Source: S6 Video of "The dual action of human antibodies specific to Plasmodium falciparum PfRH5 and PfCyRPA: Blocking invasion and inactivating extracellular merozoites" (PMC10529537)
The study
The authors film live P. falciparum blood-stage parasites (clonal 3D7) among human red blood cells, with monoclonal antibodies against PfRH5 or PfCyRPA, two parasite proteins that act together in red cell invasion. They score and time what the merozoites (the forms released from a schizont) and the red cells do.

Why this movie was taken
It is the combination condition, R5.008 IgG (anti-PfRH5, 40 µg/mL) plus Cy.009 IgG (anti-PfCyRPA, 200 µg/mL). Other movies show single antibodies and a control IgG against Ebola virus (EBL 040). Single greyscale panel of unlabelled cells; no fluorescent marker is mentioned. The printed clock runs from -3.00 s to about 599.5 s; what zero marks is not stated. Playback is 10x live speed. White and black arrows added by the authors point to selected merozoites. No scale is given.

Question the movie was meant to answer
With both antibodies present, what do merozoites released from a schizont do, inside or outside red cells, and when?

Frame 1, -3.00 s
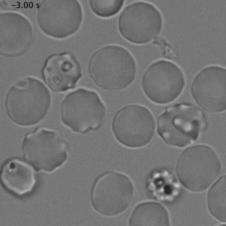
A late *P. falciparum* schizont is poised to release its merozoites among potential host red cells, in medium containing antibodies to PfRH5 and PfCyRPA. It is the compact, knobbly body touching a smooth red cell: tightly packed merozoites surround dark material that is probably haemozoin, the crystal left from digested haemoglobin. Little host cytoplasm remains visible, and no free merozoites are evident, so egress has probably not begun; zero on the clock may mark rupture.

In other work, released merozoites attach to a red cell within seconds and deform it strongly. PfRH5, held in a complex with PfCyRPA and PfRIPR, then binds basigin, a step linked to a calcium signal at the contact. A tight junction forms, the merozoite's actomyosin motor drives it inside, and the red cell usually crenates transiently before recovering. Blocking this complex typically leaves attachment and deformation possible but prevents entry. The experiment asks where that sequence stops with both proteins targeted.

Most neighbouring red cells are smooth and apparently uninfected, but several already have scalloped edges, and others contain inclusions or dark pigment suggesting older infections. These irregularities predate any visible release here, so later crenation counts as a response only if it newly follows merozoite contact.

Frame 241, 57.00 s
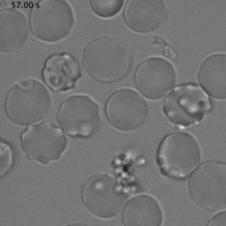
The schizont has ruptured, and merozoites now contact nearby red cells while many remain clumped around its dark residual haemozoin. It is intact at -0.5 s and its first merozoites are out by 0.75 s, so zero marks rupture and neither antibody visibly prevents release. The persistent clump may reflect incomplete dispersal, or antibody cross-linking; this movie cannot separate them.

A small group drifts to the neighbouring red cell on the haemozoin's far side and touches it by about 33 s. That cell responds in waves: between about 39.5 and 43 s it narrows, becomes thick-rimmed and folds around the merozoites at its edge, relaxes by about 46 s, then thickens again near 48 and 57 s. Waves that recur while the same group stays at the margin are best explained by merozoites pulling on the membrane, although some tilting may contribute. In other work deformation comes in several waves and survives a block of PfRH5-basigin binding (PMC4344246), so this is a stage the antibodies should leave intact.

No merozoite has convincingly entered. The bright body over the red cell beside the clump appears intermittently, so it more likely lies above or below that cell.

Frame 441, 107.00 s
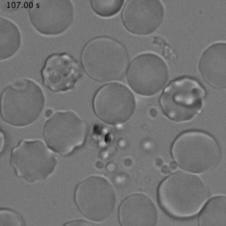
The merozoites are now dispersing from the residual haemozoin but still fail to enter red cells. The clump holds until roughly 80 s, then loosens, and by 107 s many separate round parasites lie in the medium. Stable antibody cross-linking of the whole brood is therefore less likely.

The contacted red cell goes on deforming in bouts without being entered. It stays thick-rimmed from about 62 to 70 s with merozoites in its margin, smooths by 73 s, thickens briefly near 75 s and strongly near 88-89.5 s, then is quiet from about 92 to 104 s. A trio of round merozoites stays at the same edge, one touching it at 107 s. Repeated deformation without entry fits a delay or block after attachment, where PfRH5-PfCyRPA normally acts, although the movie cannot show basigin binding.

Elsewhere contacts are weaker. One merozoite meets the smooth red cell above the clump near 91 s, and that site is clear by 98 s. Another wanders over the scalloped cell, then settles as a round body between it and a smooth neighbour from about 84 s. The bright body over the cell beside the clump shifted and then disappeared, leaving a smooth cell, which supports its having lain outside.

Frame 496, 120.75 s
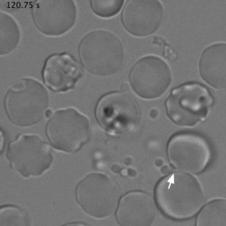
One merozoite has progressed from resting against a red cell to what is probably entry. It is the parasite of the trio still touching its host at 107 s, now marked by the authors' white arrow, a sign that in the companion films marks invasions. It stays round until about 114 s, then narrows, shows a waist at 117-119.5 s, and by 120.75 s only a small dark profile remains at the contact, while its two companions stay round outside. A merozoite squeezed at the membrane over these few seconds is what a tight junction passing along it, driven by the actomyosin motor, would produce. The host simultaneously becomes narrower and thick-rimmed. Wedging between the two red cells could mimic part of this, and no body is clearly resolved inside yet.

If it is entering, the antibody block is incomplete. It may still be slowed: the group first touched this cell about 80 s earlier, whereas contact before entry averages about 10 s in untreated parasites (PMC4344246), though the film cannot prove that this same merozoite was attached throughout.

The haemozoin and its attached merozoites now overlap the neighbouring red cell after drifting over its edge as a clump, so this is probably overlap in depth, not invasion.

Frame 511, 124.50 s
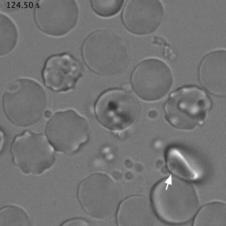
The arrowed merozoite finishes passing into its red cell as that cell abruptly rolls or buckles onto its edge. Its remnant at the membrane is a thin dark profile at 122 s and is gone by about 123.25-124.5 s, leaving only two of the original three parasites outside. Counted from the first narrowing near 115 s, entry takes roughly 8-10 s, close to the 10-11 s reported for internalisation in untreated parasites (PMC4344246), so once the junction formed the motor apparently worked at normal speed.

The host narrows gradually until 123.25 s, then within about a second becomes a slim profile crossed by a sharp bright ridge. The disc may be pulled over by the membrane drawn in with the parasite, or may simply be tipping in the medium, as the whole cell changes and neighbours also shift slightly. A smooth fold this fast is not the spiky crenation that usually follows later.

The two companions stay outside, the nearer now partly hidden by the host's edge. Sharing the same contact site did not carry them in.

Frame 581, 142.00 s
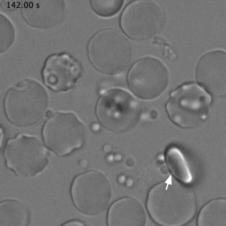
One merozoite now lies inside the arrowed red cell. From about 126 to 137 s a round, merozoite-sized profile sits just within the host margin beside the arrow, at the place where the parasite went in, while two companions remain distinct outside. With the outside count down from three to two, this fits a parasite that has crossed the membrane and lies in its new vacuole, so the double block is leaky for at least this one. By 142 s the profile is hard to separate from the host's edge shading. The vacuole itself cannot be resolved.

The host stays smooth and slim for the whole 17 s, with no recovery or crenation. Since deformation before entry is usually brief, this favours my earlier alternative that the disc is now seen largely edge-on.

A further merozoite touches this cell at 127 s, drifts away by about 131 s, and one is again at the margin by 139.5 s. Such reversible contact, with many siblings still free in the medium, suggests that most of the brood is still not invading.

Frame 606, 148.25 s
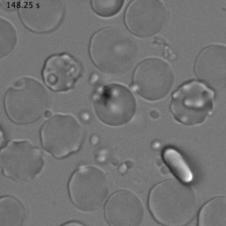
Most released merozoites still touch red cells without engaging them. The parasite at the upper end of the slim red cell lifts off by 144.5 s, fades, and one lies clear of the tip at 148.25 s, although that may not be the same one. Another reaches the smooth cell below the loose cluster by 147 s, so far without deforming it. One slides across the outline of the red cell above the haemozoin within about 3 s, then blurs. With no indentation, it is probably passing above or below that cell.

The arrowed parasite can no longer be picked out inside its host, which remains smooth and slim without crenation. The cell's shading has become brighter and more even as it turns further on edge, which would hide a body seen a few seconds earlier; two faint round companions persist at its flank, so nothing suggests that the third has come back out.

The haemozoin moves toward its red cell's edge, with attached merozoites now projecting beyond the margin, which strengthens the overlap reading. Together, the brief contacts elsewhere fit a block after attachment, but weak initial adhesion or ageing merozoites could contribute.

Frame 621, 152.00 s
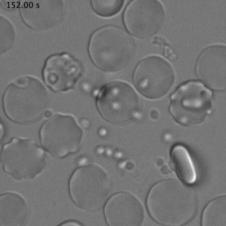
Merozoites continue to meet red cells without visibly engaging them. The one near the tip of the slim red cell moves clear by 150.75 s, and the one on the smooth cell below the loose cluster shifts just outside its rim by 152 s, leaving neither host deformed. Another goes from the edge of the smooth red cell beside the haemozoin-bearing cell to well within its outline in about 1-3 s. Invasion usually takes longer and follows deformation, so this parasite is probably above or below the cell, though later frames must exclude entry.

The slim cell swings toward upright, separating from its two round companions. A faint curved outline now lies between them and its flank, close to where the third parasite went in. It is paler and thinner-edged than the companions, so it is probably a small bulge of host membrane near the entry site rather than the parasite back outside.

The loose cluster spreads into a short row, further evidence against firm antibody cross-linking. The missing step for most of the brood still appears to follow contact, but contact alone cannot show that PfRH5-PfCyRPA function has failed.

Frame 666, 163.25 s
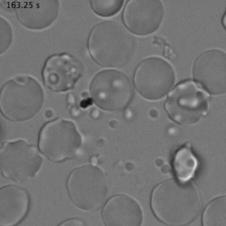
The invaded red cell now crenates, the expected host response to a merozoite that has entered. The cell is smooth at 157 s, gains an angular shoulder by 159.5 s, and by 162-163.25 s is faceted with a small projection at its tip, while neighbours show no comparable change. This is about 35 s after entry ended, within the 31-38 s averages measured for untreated parasites, and rhoptry contents delivered to the membrane are thought to trigger it (PMC4344246). A dark round body of merozoite size appears within the outline as the cell rounds and is probably the internalised parasite, although a membrane fold could look similar.

Crenation also bears on the antibodies. In other work it can occur without entry when the junction or motor is blocked, but almost never when PfRH5-basigin binding is blocked (PMC4344246). This merozoite therefore probably got past the PfRH5 step. The two companions stay outside.

Elsewhere, attachment still fails to progress. The parasite over the smooth cell beside the haemozoin-bearing cell leaves its outline, so it had not invaded. The haemozoin and its merozoites slide clear of their red cell, confirming overlap.

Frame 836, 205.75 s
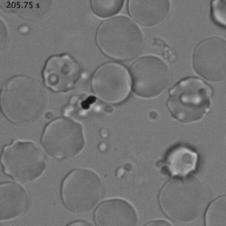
The invaded red cell is now fully crenated, contracting into a compact, faceted spheroid with short projections and staying so for about 40 s. It changes from slim to nearly round by about 184 s, while nearby red cells, including the one it overlaps, show no matching change. This sustained, local response fits a change imposed by its parasite, probably rhoptry material added to the membrane or ion and water loss, and makes simple tilting an insufficient explanation.

A dark body stays within the outline as the cell rounds or rolls, and by 205.75 s it resembles a merozoite in size. That is probably the internalised parasite, but smaller dark spots come and go, and these may be spikes seen end-on, so the body alone would not prove entry; the squeezing seen at the membrane does more.

The two companions barely move as the rounding host reaches them. The rest of the brood stays free or near the haemozoin, and bright bodies crossing nearby red cells come and go without crenation. Any escape from the antibody block is thus rare.

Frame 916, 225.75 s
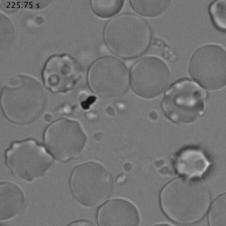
The invaded red cell stays contracted and faceted, about a minute after its shape began to change. That is not unusual, since crenation after invasion lasts about 5-10 minutes in other work (PMC4344246). It shifts away from the two companion merozoites, which stay almost in place as a gap opens. They were therefore not firmly attached to it, and had probably settled beside it. As the gap opens the lower companion shows a small knob on one side, so it may already be losing its round form. The dark body inside the host largely keeps its place near the pointed side, though its contrast weakens at about 216-220 s.

The remaining clump keeps loosening around the haemozoin, and several merozoites now lie separately. One passes across the adjoining smooth red cell from about 209 to 222 s and is gone from its outline by 225.75 s, without deforming it: another encounter, or simple passage above the cell, without entry.

The far smooth cell beyond the inclusion-bearing cell again shows a notch in its rim by 225.75 s. It had the same notch before the schizont ruptured, so this is a standing fold or dimple that comes and goes with tilt and focus, not a merozoite's work.

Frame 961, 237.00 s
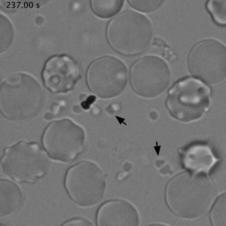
The brood remains largely outside red cells almost four minutes after rupture, and some free merozoites are no longer the compact round bodies they were. The authors' black arrows now mark the companion pair left behind by the crenated cell and a parasite near the haemozoin; in the companion films such arrows mark extracellular merozoites starting to become 'pseudo-rings'. The lower companion carries a small projection throughout the interval, the upper one is indented, and the parasite near the haemozoin is angular. These probably are the first steps of the shape change a newly entered parasite makes, here taken without a host, although degeneration could look similar. In the control IgG film the free merozoites stay round for ten minutes, so the change is not simply what stranded merozoites do.

One out-of-focus body drifts from the medium to within the outline of the smooth cell beside the haemozoin after about 229.5 s; without deformation, it probably lies above or below that cell. The notch in the far smooth cell persists without a parasite, as a standing fold would.

The crenated cell stays contracted, with several shifting dark patches beside the larger body.

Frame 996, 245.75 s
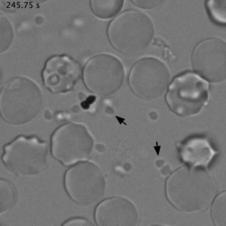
Merozoites and red cells still come together, but drift appears to make these contacts and none proceeds to visible engagement. A round merozoite in the medium beside the scalloped cell below the haemozoin stays nearly still while that cell drifts against it. The red cell beneath the crenated cell likewise shifts until its rim reaches the projection of the lower arrowed companion. Neither host indents at the contact, though a few seconds is too short to call failed invasion. The bright body over the smooth cell beside the haemozoin leaves its outline by 242 s, so it had not entered.

The free arrowed merozoites are still changing rather than merely rotating. The lower companion keeps its projection at the same side throughout, and the upper one and the parasite near the haemozoin remain angular. A feature that holds its direction for many seconds points to a real process of the parasite's surface, although its cause cannot be seen.

The crenated host remains contracted. A round, merozoite-sized dark body shows near its pointed side from about 239.5 to 244.5 s, consistent with the internalised parasite, although a membrane spike could mimic it. The far cell's notch fades for now, as a fold shifting with tilt would.

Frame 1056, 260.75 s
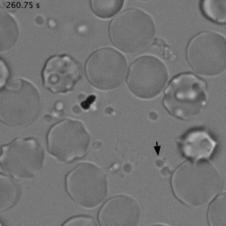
The one invader is still the exception: its host red cell stays contracted and faceted about 100 s after its shape began to change. A round, merozoite-sized dark body lies near the cell's pointed side through nearly the whole interval, staying with the cell as it shifts slightly, as a retained parasite would, although a spike seen end-on could contribute. Host volume and membrane shape have not yet visibly recovered.

Outside, contacts remain passive. The scalloped cell below the haemozoin drifts away from its nearby merozoite, which was therefore not tethered by a tight junction. The red cell beneath the crenated one stays with its rim against the projection of the lower companion, but is not indented there, so touching for about 15 s has not led to engagement.

The arrowed parasite near the haemozoin looks rounder once a bright body beside it shifts, so some of its earlier elongation was probably overlap. The upper companion is angular and begins to lengthen toward the end of the interval, a further sign that its shape, not just its orientation, is changing.

The far cell's notch comes back into view after about 253 s, with no parasite in it, as expected for a standing fold.

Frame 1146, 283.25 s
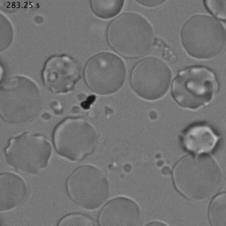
A stranded merozoite visibly remodels outside any red cell. The upper companion lengthens from about 263 s, and by 268-276 s it has become two small dense lobes in a line, each smaller than the original parasite, and stays that way to 283.25 s. The third small body beside the pair is thus one of these lobes, joined by a fine bridge or pinched off. The lower companion keeps its side projection. This is early amoeboid reshaping without a host, or fragmentation; the movie cannot tell which. The parasite beside the haemozoin is also irregular again, with small protrusions.

The invaded red cell is still contracted about two minutes after its shape began to change. It keeps its facets and pointed projections, and the dark, merozoite-sized body holds its place near the pointed side, which supports a retained parasite over a passing one.

A blurred bright body comes within the outline of the smooth red cell just above the haemozoin from about 272 s, and shifts across it to 283.25 s. With no deformation, it is probably a merozoite above or below that cell. The scalloped cell below the haemozoin drifts back against its nearby merozoite, again without indenting.

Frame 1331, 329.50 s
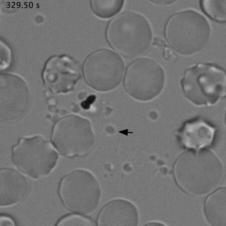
The blocked brood keeps sampling red cells by drift rather than entering. The blurred bright body over the smooth cell above the haemozoin leaves by 290.75 s and then wanders within the outline of the next cell, deforming neither. It is therefore probably a free merozoite outside both, although only its position is clear. Another merozoite leaves the scalloped cell below the haemozoin and settles into focus in the medium, round and alone, where the authors now mark it. This was another contact that did not become entry.

Other stranded merozoites keep their altered form. The upper companion remains two dense lobes, the lower one keeps its side projection against the red cell's rim without indenting it, and the parasite beside the haemozoin turns from irregular to distinctly three-cornered. With a round sibling in the same field, this argues for change one parasite at a time.

The invader's host remains contracted about 170 s after its shape began to change. Its pointed corner looks blunter by 329.5 s, possibly early relaxation or slight rotation. A broader round dark body beside that corner persists, alongside a smaller spot. A parasite spreading after entry would fit, but folds could still contribute.

The far cell's standing notch drops out of view by about 322 s.

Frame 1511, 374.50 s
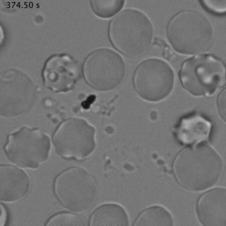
Several stranded merozoites now change shape abruptly in the medium, about six minutes after rupture. The lower companion, compact with its side projection until about 328 s, collapses within about 2.5 s to small dots with faint threads by 330.75 s. The parasite beside the haemozoin, already three-cornered at 329.5 s, becomes a set of thin, branching processes between about 345 and 359.5 s and keeps that form to 374.5 s. A round parasite in the open lower medium lengthens from about 363 s, beside a neighbour that is already irregular. Blocked merozoites may be making the amoeboid change normally made after entry, which can begin within about five minutes of invasion (PMC12116788), although degeneration or fragmentation could look similar. It is not synchronous: the arrowed merozoite stays fairly compact, and another isolated one remains nearly round.

The invader's host remains contracted and faceted about 215 s after its shape began to change, still within the usual 5-10 minutes (PMC4344246). The pointed corner remains visible, so its apparent blunting was not clear recovery. The round dark body stays at that side throughout, consistent with a retained parasite. No other red cell shows a convincing new entry.

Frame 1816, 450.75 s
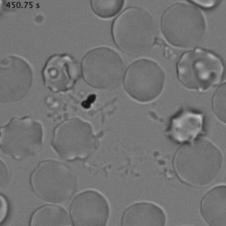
The stranded merozoites keep losing their compact form, now one at a time in open medium. The clearest is the isolated one beside the crenated cell: it stays round through about 425.75 s, is elongated and bent by 438.25 s, and by 450.75 s has a narrow process reaching toward that cell. Seven minutes of roundness followed by change within about 13 s looks like a triggered reshaping, probably the cytoskeletal change normally seen after entry. It is not an automatic result of being stranded, as free merozoites in the control IgG film stay round for ten minutes; what sets it off here is unknown. The parasite in the lower medium splits into lobes by about 385 s and then scattered thin fragments, and fine branches spread further around the haemozoin, so degeneration may explain part of this. The pair beside the lower red cell keeps its remodelled, lobed form.

The scalloped cell below the haemozoin drifts against the recently arrowed merozoite at about 402 s. That parasite, still round on arrival, becomes bent and drawn out at the cell's rim by about 442-450 s, without clear new deformation of the cell or entry.

The invader's host is still contracted almost five minutes after its shape began to change. The dark body fluctuates in contrast but persists.

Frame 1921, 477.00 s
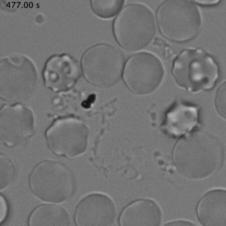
The stranded merozoites go on remodelling outside host cells, eight minutes after rupture. The isolated one beside the crenated cell keeps its process pointing toward that cell until about 459.5 s, then by 464.5 s swings upright, with a new faint extension at one end and a small separate-looking dot at the other. It holds this lobed form to 477 s. Process turnover by its actin cytoskeleton could produce this, as in a young ring, but a detached dot would instead suggest fragmentation.

The merozoite at the rim of the scalloped cell below the haemozoin never entered. As that cell drifts away, a thin, beaded strand of parasite material stays in the medium, so the flattening was reshaping or breakdown outside the host, without firm attachment. Beside the lower red cell, the upper companion persists as its two dense lobes and the lower as loose material at the rim, so forms taken minutes ago are stable rather than passing.

The invader's host remains contracted over five minutes after crenation began, its dark body still near the same side.

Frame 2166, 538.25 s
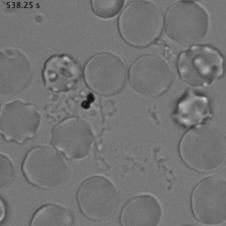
The stranded parasites go on spreading nine minutes after rupture, so nearly the whole visible brood has changed shape outside host cells; one round body in open medium, beyond the inclusion-bearing cell nearest the haemozoin, is a clear exception. The already lobed group beside the lower red cell loosens from about 487 s and by 507-538 s forms a bent, beaded chain with thin processes, staying put as that red cell drifts away: again, no firm attachment. The parasite beside the crenated cell keeps its separate-looking dot until about 507 s, then by 538.25 s looks like one slender, tapering body. That favours a thin process over a shed fragment, though defocus could hide a gap. Elsewhere, scattered beads still fit breakdown, so amoeboid change and degeneration probably coexist.

The invader's host remains contracted over six minutes after crenation began, and a pointed projection stands out clearly from about 507 s. The dark body inside broadens and fades somewhat, as a parasite spreading into a ring might, but membrane folds could do the same. No other red cell shows a new entry.

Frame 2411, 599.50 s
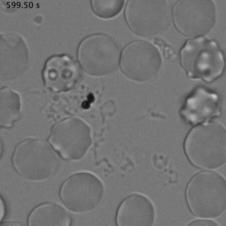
The stranded brood keeps remodelling ten minutes after rupture. The parasite beside the crenated cell is now a stiff-looking rod that swings about a quarter-turn between about 558 and 599.5 s, and a faint filament trails from its other end from about 569 s. It turns almost in place while red cells drift past, so it is probably stuck to the coverslip by that end. Motor activity or gentle flow could drive the swing. In the lower medium, beaded material forms curled, loop-like outlines by 589-599.5 s. That resembles amoeboid reshaping more than the simple scattering I noted, although collapsing membrane could look similar.

The invader's host stays contracted over seven minutes after crenation began. That is still within the 5-10 minutes reported after normal invasion (PMC4344246), so the lack of recovery by the last frame does not mark this host as abnormal. The parasite is no longer distinct among shifting patches, and the film cannot show whether it becomes a ring.

No other red cell shows a convincing new entry. Overall, most merozoites made contact without entering, consistent with a block after attachment, with one escape visible.

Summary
A *P. falciparum* schizont ruptured between -0.5 and 0.75 s, so neither antibody visibly blocked egress. Its merozoites stayed clumped around haemozoin until about 80 s, then dispersed. In other work, PfRH5 with PfCyRPA binds basigin after attachment and deformation, leading to rhoptry release, junction formation and motor-driven entry. Here merozoites repeatedly touched red cells, and one group deformed its red cell in waves from about 40 to 90 s, but nearly all contacts ended without entry.

One merozoite of that group did enter. It narrowed at the membrane from about 115 s, was gone from outside by about 124 s, and appeared as a round body inside from 126 to 137 s. Its host crenated from about 159 s, roughly 35 s after entry, and had not recovered by 599.5 s. Those timings match untreated invasion: 10-11 s to enter, 31-38 s to crenation, 5-10 minutes crenated (PMC4344246).

The stranded merozoites stayed round for about four minutes, then changed one by one: a projection by about 226 s, a two-lobed form by 276 s, a sudden collapse at 330 s, then branched, rod-like or beaded forms. One round body beyond the inclusion-bearing cell nearest the haemozoin stayed compact to 599.5 s.

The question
Largely answered for this schizont. Most merozoites remain outside red cells, as free round bodies at 142 and 225.75 s, and lose their compact form there from about four minutes, as the branched bodies show at 599.50 s. One entered at about 115-124 s. Crenation without entry is an unlikely alternative, because the constriction, the outside count falling from three to two, and the body inside all agree; blocking PfRH5-basigin also nearly abolishes crenation in other work (PMC4344246), so this merozoite probably escaped the block. The movie does not show the molecular step blocked in the others. One schizont cannot measure efficiency, or separate the two antibodies' effects.

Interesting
Extracellular merozoites changed shape at different times, sometimes within seconds. In the control IgG film the free merozoites stayed round for ten minutes, while the anti-CyRPA film checked (Cy.009, 60 µg/mL) shows similar branched forms, so antibody binding may trigger a ring-like programme, though some beads look like breakdown. Confidence in the change is high, in its cause moderate. Test with viability, membrane and actin reporters, adding an actin inhibitor, and Fab fragments of these antibodies.

The group that yielded the invader first touched that red cell at about 33 s, some 80 s before entry began, against about 10 s of contact normally (PMC4344246). The antibodies may slow the PfRH5 step without stopping it, while entry itself keeps normal speed. Confidence is low to moderate, since one merozoite could not be followed throughout. Test by timing many invasions with a calcium dye in the host.

A branched, beaded body beside an uninfected red cell was present at -3 s and barely changed by 599.5 s. It resembles the remodelled merozoites, so it might be stranded parasites from an earlier rupture and show a stable end state. Confidence is low, since ordinary debris could look similar. Test by staining for parasite DNA and merozoite surface protein.

